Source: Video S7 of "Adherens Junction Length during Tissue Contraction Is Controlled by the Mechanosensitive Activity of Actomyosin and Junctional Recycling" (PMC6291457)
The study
The authors film the amnioserosa, the tissue that contracts during dorsal closure of the living Drosophila embryo, and ask how cells control the length of their adherens junctions. They alter endocytosis or E-cadherin levels, cut junctions with a laser, or stretch the tissue by pressing the embryo with a coverslip.

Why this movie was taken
It is the stretching experiment in embryos expressing dominant-negative Rab5 (Rab5DN) in the amnioserosa to impair endocytosis; Rab5 is a small GTPase of early endosomes. It covers the periods before and during stretch; the time of stretch onset is not stated. Single panel, spinning-disk confocal. Green: myosin II (Sqh-GFP). Magenta: E-cadherin-Tomato, marking adherens junctions and so cell outlines. The printed clock runs from 0 to 2160 s (36 min); the frame interval is not stated. Scale bar 10 µm.

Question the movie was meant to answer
In amnioserosa cells with impaired endocytosis, how do cell area, junction shape and myosin distribution behave before and during an external stretch?

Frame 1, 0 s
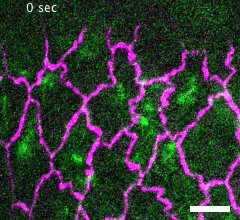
The amnioserosa is a thin epithelial sheet whose cells shrink their apical faces to help close the dorsal side of the fly embryo. E-cadherin junctions tie the cells together, and in earlier work pulses of myosin II across the apical cortex were shown to pull on those junctions from inside. A shrinking cell ends up with more perimeter than it needs, so it must either remove junction material or let the junctions buckle. Endocytosis is a candidate for that removal, and Rab5DN impairs it here. Stretching then asks whether the excess length acts as slack that cells can draw on as they are enlarged.

The tissue, presumably still unstretched, already carries such slack: many E-cadherin junctions zigzag between vertices, with sharp kinks and thickened stretches, where membrane is probably folded or E-cadherin has accumulated. Other junctions run fairly straight, so the slack is uneven. Myosin II sits mostly in medial patches, including a compact focus beside a kinked junction in a central cell, while the large, rounded cell nearby has almost none. Neighbours therefore seem to be at different contractile phases, and the machinery still assembles despite Rab5DN, though one frame cannot show pulsing. Contraction without matching junction removal would explain the waviness, but low junctional tension could also contribute.

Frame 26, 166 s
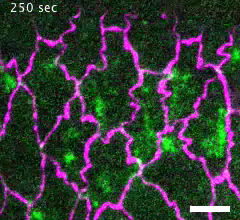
Myosin II is pulsing in these Rab5DN cells, which the first frame could not show. The large rounded cell that was almost empty of myosin builds a bright patch near one corner by 40 s on the printed clock. This disperses, little remains around 170-210 s, and by 250 s a new band lies along the cell's opposite side. Its neighbours light up at other times, so the cells pulse out of step.

Shape follows myosin: the large cell is rounder with smoother borders when myosin is low, and narrower at 250 s, when its border with the neighbour toward the central cell is kinked again. That junction probably buckles as the cortex contracts and unfolds as the cell relaxes, a reversible slack. By contrast, the thick, folded junction between that neighbour and the central cell stays crumpled throughout, as expected if excess membrane is not removed, though without a control Rab5DN cannot be proven responsible. Cells do not enlarge together, so there is no sign of stretch yet.

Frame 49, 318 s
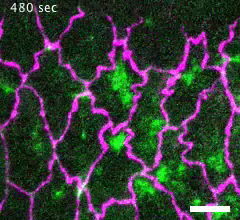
The Rab5DN cells go through another contraction cycle, and pulling by one cell now deforms the borders it shares with others. The cell on the far side of the central cell is broad and nearly free of myosin II by 400 s on the printed clock. By 480 s it has built a large medial myosin mass and narrowed. The cell just below it forms a strong focus at its upper end, where its side borders pinch inward into sharp bends, so local myosin assembly probably draws in nearby junctions.

The large rounded cell also repeats its cycle: its borders are smooth and its myosin sparse around 360 s, a patch returns by 440 s, and the kinks are back by 480 s. This supports reversible buckling. The thick fold beside the central cell persists even as the lower part of that junction straightens, so slack there looks local and longer-lived, consistent with impaired removal but not proof of it. Neighbours still change area out of step, so stretch is not evident.

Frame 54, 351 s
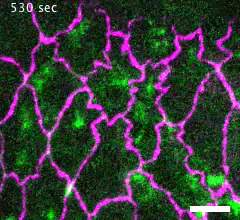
The contraction wave in the middle of the tissue passes to other cells, and the borders relax where myosin II disassembles. In the cell beyond the central cell, the medial myosin mass condenses against their shared border around 490-510 s on the printed clock, then disperses by 530 s as the cell broadens. The cell below loses its focus between 500 and 510 s. Its pinched upper end widens and the sharp bends there become shallower, supporting the idea that myosin drew those junctions in.

Meanwhile the central cell's upper end narrows as a myosin streak appears there, and its faint upper border shortens and bends. The relaxing neighbour may help squeeze it. The large rounded cell gathers myosin into a compact patch in its narrow lower corner while its upper borders smooth out, so contraction can be confined to part of a cell.

The thick fold beside the central cell persists despite these shape changes. Neighbours still move out of step, with no clear stretch.

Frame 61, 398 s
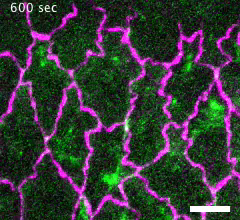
Contraction passes on again, and unfolding borders take up part of the shape change as cells relax. The cell beyond the central cell loses its last myosin by about 580 s on the printed clock and broadens further, its stepped borders becoming shallower. Above the central cell, a neighbour's myosin condenses against their shared border at 550-560 s, then vanishes. That short, bent border becomes longer and flatter as the central cell's upper end widens, supporting usable slack.

The cell below the cell beyond contracts again, this time from its opposite end. From 550 s its myosin gathers along its lower edge into a dense focus, with a strand reaching toward its border with the central cell. The cell narrows and its arched lower border is drawn into a peak, probably by direct pulling.

The large rounded cell's corner patch disperses; a new one forms higher up by 590 s and its smooth upper border crinkles again. The thick fold opens slightly but stays zigzagged, and its straighter lower part kinks again. These opposing changes still argue against external stretch.

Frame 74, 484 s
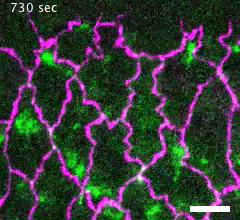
Contraction now passes into the central cell, while the large rounded cell gives up its tension and unfolds. The rounded cell's upper myosin patch peaks around 600-620 s on the printed clock and is gone by 690 s, when its crinkled upper border has become nearly straight. A brief lower-corner patch at 690-710 s does not reverse this.

In the central cell, medial myosin builds along its length by 640-660 s. The cell shrinks from about 223 to 155 µm² between 610 and 680 s, losing nearly a third of its apical face, then partly reopens as myosin becomes diffuse. The minimum falls at the end of the myosin peak, as expected if the borders follow cortical force.

The cell below the one beyond loses its lower focus and builds a dense patch at its opposite, upper end by 640-660 s. That end pinches and its borders fold sharply, then it widens after the myosin disperses. Its shifting site of assembly may fold different borders in turn.

The thick fold remains zigzagged throughout, and cells still change shape out of step, so stretch is not evident.

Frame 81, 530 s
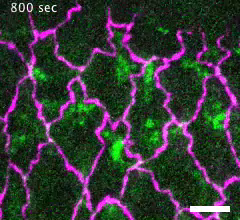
Contraction now centres on cells on the other side of the central cell, while the rounded cell stays slack until a new patch forms along its outer side at 780-800 s on the printed clock. A flask-shaped cell, which borders the cell beyond the central cell and the cell below that one, condenses myosin II in its lower tip at 730-760 s and loses it by 780 s. New myosin gathers at its upper end from about 790 s. By 800 s that end is pinched into a narrow neck and its border with the cell beyond has become stepped, probably buckled by local pulling.

The cell below, the central cell's lower neighbour, also contracts. Its medial patch appears by 780 s and condenses beside the thick lower border it shares with the central cell, as its upper half narrows and its border with the flask-shaped cell bends sharply inward. The lower border stays crumpled.

By contrast, the cell between the central cell's lower end and the rounded cell loses its upper myosin after 760 s; that end widens and its kinked border with the rounded cell straightens. Junction length is therefore still folded and drawn out locally, in opposing phases, with no clear stretch.

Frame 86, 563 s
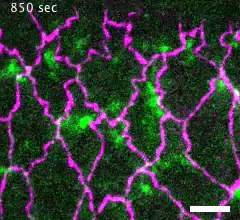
Contraction passes from the lower neighbour to the flask-shaped cell, and the thick border between the lower neighbour and the central cell now gives up some of its stored length. The lower neighbour's myosin patch draws toward its upper end by 830 s on the printed clock and is much weaker by 850 s. As it fades, the lower half of that thick border runs almost straight, while the upper part stays stepped. At least part of the fold can therefore be drawn out, despite Rab5DN.

In the flask-shaped cell, loose upper myosin condenses into a compact focus by 850 s. The cell narrows there as its side vertex moves inward, and its border with the lower neighbour folds tightly beside the focus.

The central cell's myosin extends down along its opposite flank, which crinkles as the cell narrows. The cell between its lower end and the rounded cell keeps widening at its upper end, probably taking up length there. These opposing changes still suggest internal pulling, not external stretch.

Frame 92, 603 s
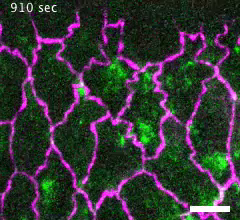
Contraction leaves the middle of the flask-shaped cell and restarts at its upper tip, while the central cell shifts its pulling to its lower end. The flask-shaped cell's focus is nearly gone by 890 s on the printed clock; its middle reopens and the tightly folded border smooths. By 910 s a small myosin focus fills its upper tip, now pinched beneath the vertex.

In the cell beyond the central cell, which borders both, myosin appears near the lower corner, forms a mid-cell band at 890 s and reaches the upper end by 910 s as that end narrows, probably by successive assembly rather than transport.

The central cell's opposite-flank myosin disperses, then condenses low down at 900-910 s. Its lower end draws up and blunts, lengthening the short junction beneath it, and the thick lower border becomes more stepped again. That supports reversible folding there. Meanwhile the cell between the central cell's lower end and the rounded cell shrinks beside a lower patch until about 890 s and then reopens, as the rounded cell shrinks around its own lower patch. Opposing phases continue without clear stretch.

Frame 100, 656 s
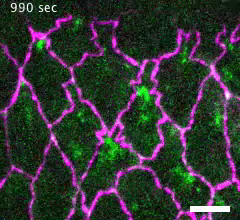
Contraction now centres on the lower neighbour, wedged between the flask-shaped cell and the central cell. Its small patch beside the thick lower border fades by 940 s on the printed clock, and myosin II condenses at its upper end by 950-960 s. That end narrows sharply, crumpling the top of its border with the flask-shaped cell and bending the thick lower border into a tight hairpin, while the flask-side border's lower part is straight. One focus can therefore buckle nearby junction and pull taut what lies farther away.

The cell beyond the central cell loses its upper myosin by 980 s and enlarges. Its border with the flask-shaped cell, whose tip focus has gone, lengthens and straightens, probably through both relaxation and the lower neighbour's pull on their shared vertex.

The central cell's lower myosin disperses and that end widens; a new focus then narrows its upper neck by 990 s. Farther along, another cell's top border shortens and thickens beside a new focus. Straightening remains local, without clear stretch.

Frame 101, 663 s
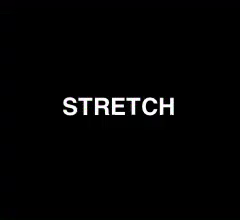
The amnioserosa is now about to be pulled from outside: a title card marks the stretch, and no cells are visible, so the tissue's immediate response cannot be read here. The card confirms that everything up to 990 s on the printed clock was the unstretched baseline, in which Rab5DN cells changed shape only through their own and their neighbours' out-of-step myosin II pulses.

The sheet enters the stretch with much junction length still folded. In the last view, the central cell's upper neck is kinked around a myosin focus, and the thick fold beside it is bent into a hairpin. If these folds are usable slack, enlarging cells should probably straighten them together before E-cadherin junctions need to lengthen. Folds held by adhesion or by local myosin pulling might instead persist. Simultaneous enlargement of neighbours would distinguish external stretch from the one-cell-at-a-time relaxation seen so far.

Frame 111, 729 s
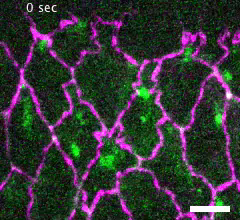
The amnioserosa has not yet been pulled at the first view after the title card, although the printed clock has restarted at 0 s. The same cells occupy almost the same places, and the total apical area of eight tracked cells is within 1% of the last baseline view. The persisting folds therefore describe the starting state and say nothing yet about resistance to stretch.

The starting state still holds much stored junction length. The central cell's upper neck is narrow and stepped around a dense myosin II focus, and its thick E-cadherin border with the lower neighbour is sharply folded at that neighbour's pinched upper end. E-cadherin also forms tight loops and thick clumps farther up the tissue, while other borders run long and fairly straight.

Myosin remains patchy: the lower neighbour carries a medial patch, whereas the cell beyond the central cell has little. The cells therefore begin the stretch at different contractile phases. Whether myosin still pulses, and whether the folds open together, needs later frames.

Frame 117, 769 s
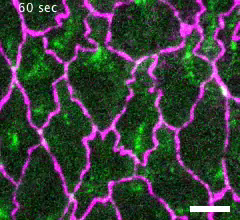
The amnioserosa sheet now yields to the external pull: all the tracked cells enlarge at once, which never happened in the baseline. Between 10 and 40 s on the restarted clock the total area of eight cells rises by about 11%, then levels off. Their vertices spread by about 5% along the cells' long direction and 6% across it, while the upper tissue comes into focus. Pressing a curved sheet flat would do both, so some of this may be lost tilt.

Little of the enlargement is taken up by visible unfolding. Across a dozen borders, length along the border and distance between vertices both grow by about 9%, and mean straightness stays near 0.93. The junctions seem to lengthen with their folds kept, though very fine folds would escape notice. A few do open: the hairpin beside the central cell spreads into a shallow V as the lower neighbour's pinched end widens.

Myosin II still turns over. The central cell's neck focus disperses by 30 s and a new medial streak accompanies crinkling at its lower end. Patches in the lower neighbour and the flask-shaped cell disperse by 50-60 s, and myosin appears at the upper corner of the cell beyond.

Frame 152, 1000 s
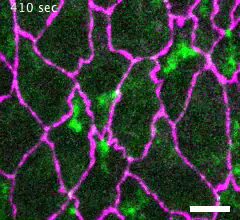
The amnioserosa is now held stretched, yet the Rab5DN cells go on pulsing: shared vertices keep no common direction, and cells change area out of step around medial myosin II. In a companion embryo of the study without Rab5DN, stretched the same way, medial foci fade within about 2-4 min, myosin lines the junctions and areas stay nearly constant. That switch does not happen here, so impaired endocytosis probably leaves the cells in their pulsing state.

The central cell gives up stored junction length. Its myosin spreads up into the neck by 180 s on the restarted clock, then becomes diffuse, and the neck widens from 240 s. Its stepped border with the cell beyond unfolds gradually and is nearly straight at 410 s, when a myosin focus in that cell abuts it, so relaxation and a neighbour's pull probably both draw it taut.

Unfolding remains reversible under load. The shallow V at the lower neighbour's upper end flattens by 290 s, then folds sharply at 380-410 s beside a new focus. The flask-shaped cell's upper end is pinched around myosin at 180 s and again at 410 s. The thick lower border loosens to shallow steps near 290-330 s and zigzags again by 360 s.

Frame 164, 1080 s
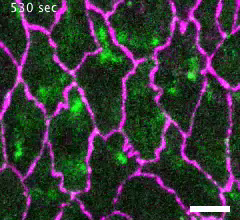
Contraction passes from the neighbours into the central Rab5DN cell, and the borders open where myosin II has gone. The lower neighbour's upper focus fades by 430 s on the printed clock, and its sharp V spreads into a shallow one by 490 s as the cell beyond the central cell, also losing its myosin by 450 s, widens at its lower end. The flask-shaped cell loses its neck myosin by 450 s, and its neck and lower end both broaden.

The central cell meanwhile assembles myosin at its upper end around 450 s and lower down by 470-490 s. It narrows, and the lower zigzag border compacts into tighter folds, probably as the cortex pulls the lower end in. At 530 s the folds are tight beside a patch in the lower neighbour, so either cell may crumple this border.

Folding from either side also occurs at the flask-shaped cell's neck: a patch in the cell on its upper flank condenses against their border at 490-510 s, which becomes stepped, before the flask-shaped cell builds its own focus there by 530 s. Under sustained stretch, contraction still folds borders locally.

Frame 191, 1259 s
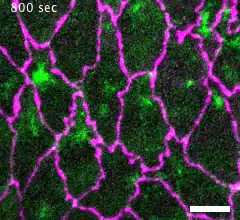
The stretched Rab5DN cells keep contracting in turn, and myosin II folds borders that open again once it disperses. In the flask-shaped cell the upper focus thickens into a broad patch at 550-570 s on the printed clock, holding its neck stepped, then disperses by 610 s. Myosin gathers next in the lower end of the cell beyond the central cell, which is pinched around a focus at 610-620 s.

On the central cell's opposite flank, diffuse myosin at 620 s condenses against the shared border by 660 s, bending it into a sharp Z. The fold loosens by 710 s as that mass disperses, and although a weaker medial patch appears at 760 s, the border is much straighter by 800 s. Myosin position and force therefore probably matter more than its presence alone.

The flask-shaped cell broadens with little myosin at 660 s, then builds a dense upper focus by 760 s; its neck narrows and both side borders crumple, persisting at 800 s as the myosin becomes diffuse. The cell on its upper flank then contracts its upper end.

The central cell's lower zigzag, tight at 560 s, loosens around 660 s, tightens at 760 s beside a patch in the lower neighbour, and loosens again. Sustained stretch leaves usable slack here.

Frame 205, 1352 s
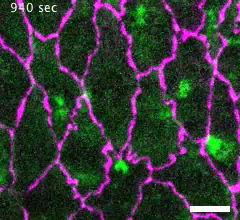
Contraction runs through the central cell and the cell on its opposite flank, then moves to their surroundings, where foci gather some junctions and stretch others. The central cell's upper patch at 820 s on the printed clock becomes a network spanning its apex by 850 s, condenses in a lower corner at 870 s and is largely gone by 920 s. The cell narrows, with stepped sides and a tight lower zigzag, then widens as its border with the cell beyond straightens; the lower zigzag stays tight.

The opposite-flank cell builds an upper focus at 850 s that disperses by 920 s, and its upper end broadens. A dense focus then forms in the rounded cell, beside their lower vertex. That vertex moves toward the focus; the bent border between the two straightens and the short border beneath the opposite-flank cell lengthens and thins, probably pulled taut. Meanwhile, a focus at the upper tip of the lower neighbour gathers the lower end of the cell beyond to a point.

The flask-shaped cell's neck reopens, and a lower focus forms at 890-930 s. Vertices still move out of step, so local pulling, not renewed stretch, explains this straightening.

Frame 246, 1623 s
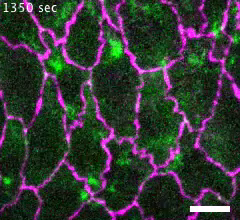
Contraction alternates across the border between the central cell and the cell on its opposite flank, and E-cadherin folds return wherever myosin II gathers. By 1010 s on the printed clock the rounded cell's dense focus is gone, and the central cell carries upper and lower foci; its narrowed upper border is bent. Myosin then condenses at the upper end of the opposite-flank cell (1080 s) and back in the central cell against their shared border (1140 s). This border is folded beside central-cell myosin at 1220-1280 s and loosens by 1350 s, while the upper border has lengthened and straightened.

The cell between the central cell's lower end and the rounded cell builds a focus at 1080 s that gathers the short border above it almost to a point; it reopens by 1140 s. The pointed lower end of the cell beyond, repinched beside myosin at 1280 s, is broad at 1350 s.

The flask-shaped cell contracts around a large upper mass at 990-1010 s, in step with one in the cell beyond; its neck and the central cell's lower border stay crumpled at the sampled times. With no coordinated enlargement, these Rab5DN cells probably still hold slack under sustained stretch.

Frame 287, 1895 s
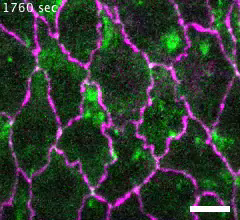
The stretched Rab5DN cells still pull their ends in and let them out again, so slack is recycled rather than used up. In the flask-shaped cell, myosin II fills the neck at 1490 s on the printed clock and the sides pinch together. By 1560 s the myosin has gone and the neck's sides run nearly straight. Myosin returns by 1600-1620 s, the tip is open and rounded at 1690 s, and at 1760 s new foci narrow it and crease its border with the cell beyond.

The central cell condenses its myosin from about 1420 s. At 1560 s a focus caps its lower end, which has closed to a slit between tightly folded borders. That end opens to a V by 1620 s, narrows again at 1690 s and reopens by 1760 s, probably as local contraction fades.

The cell beyond loses its 1410-1430 s patch, pulses again at 1660 s and is broad at 1760 s. The short border at its lower end carries faint E-cadherin then, perhaps from thinning or leaving focus.

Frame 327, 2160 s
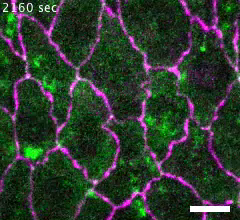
At the end of the record the Rab5DN cells still take up and release junction length with each contraction, so 36 min of load has neither used up the reversible slack nor stopped the pulses. The central cell's long-crumpled lower border is drawn nearly straight at 2030 s on the printed clock. It takes on small steps again by 2090 s, when myosin II forms a medial strand and a lower patch and the lower end closes in, and it is straight by 2160 s. That fold is therefore recoverable length.

The flask-shaped cell's myosin spreads down from the neck by 1830 s, narrowing the cell and crinkling both sides. After further brief foci, it ends broad, with diffuse myosin and smoother neck borders, while its border with the lower neighbour stays bent. Above the central cell, a dense focus at 2090 s shortens their shared border, which lengthens once the focus disperses.

The enlargement is held: the seven tracked cells still fully in view cover about 11% more area than their baseline mean. Their borders are on average no straighter than before the stretch, so some straighten only as others fold. Contraction, relaxation and neighbours' pulling, more than the steady load, seem to set which.

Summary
Amnioserosa cells are joined by E-cadherin junctions, and myosin II assembling in the apical cortex pulls on them. Over the baseline (0-990 s, first clock), these Rab5DN cells pulsed out of step. Where myosin condensed, the cell usually narrowed and nearby borders buckled; where it dispersed, the cell broadened and many borders straightened. The central cell, for example, shrank from about 223 to 155 µm² between 610 and 680 s. Stored junction length was thus folded and released repeatedly, although some folds were more persistent.

After the title card the clock restarts, and the first two views (0 and 10 s) are still essentially unstretched. Between 10 and 40 s all tracked cells enlarged together, by about 11% in total area and similarly along both axes, as expected from an external pull, though flattening of a curved sheet could contribute. The enlargement was held, but pulsing continued and still folded borders, for example at 410-570 s. The central cell's crumpled lower border was nearly straight at 2030 s, slightly stepped at 2090 s and straight again by 2160 s, while its neighbour's other border became more bent. Slack therefore works as a reversible reserve, set cell by cell by contraction, relaxation and neighbours' pulling.

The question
Before stretch, cell areas fluctuate out of step, junctions are often wavy (mean straightness of a dozen borders about 0.91) and myosin II forms transient medial patches that shift position. On stretch, areas rise once and then fluctuate again by a similar amount. Mean straightness hardly changes (0.93 at 30-60 s, about 0.90 mid-stretch, 0.92 at the end). Myosin keeps pulsing medially, with only a slight relative rise at the junctions.

The study's companion movie without Rab5DN looks different. Its junctions are straighter before stretch (about 0.95). After stretch medial foci fade, myosin builds up along the junctions over 2-5 min (edge-to-centre ratio about 1.8 to 2.7, against 1.2 to 1.3 here) and areas become almost steady. With endocytosis impaired, the cells therefore keep pulsing instead of switching to junctional myosin. One reading is that wavy junctions stay too slack to trigger the switch; that link is inferred. Earlier work independently found highly wavy junctions and about 50% more apical membrane in Rab5DN amnioserosa (PMC3077405). This is one embryo per condition, endocytosis and tension are not visible, and the two embryos may not have been stretched equally.

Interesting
1. A single myosin focus can crumple junction beside it while distant junction is pulled straight (950-960 s, baseline; around 920 s, stretch). Force may therefore be transmitted unevenly along one border. The pattern is fairly clear, the mechanics inferred. Laser cuts on folded and straight segments of the same border would compare tension.

2. Some folds return at similar places, notably the central cell's lower border, even after straightening (2030-2160 s). Local E-cadherin clusters or membrane stiffness may bias buckling, or myosin may simply reassemble there. Recurrence is visible; a "memory" is speculative. Tracking curvature against myosin and E-cadherin, and perturbing each locally, would separate these.

3. E-cadherin dims during the stretch, but unevenly: one short border, at the lower end of the cell beyond the central cell, loses about half its signal by the end, while seven others lose 7-26%. Bleaching may explain the general fall but not the difference. That border stays about as long as before, so dilution by lengthening is an unlikely cause; local loss of E-cadherin or a dip out of focus could do it. Total intensity per junction through z-stacks, an unstretched imaging control and FRAP would test this.

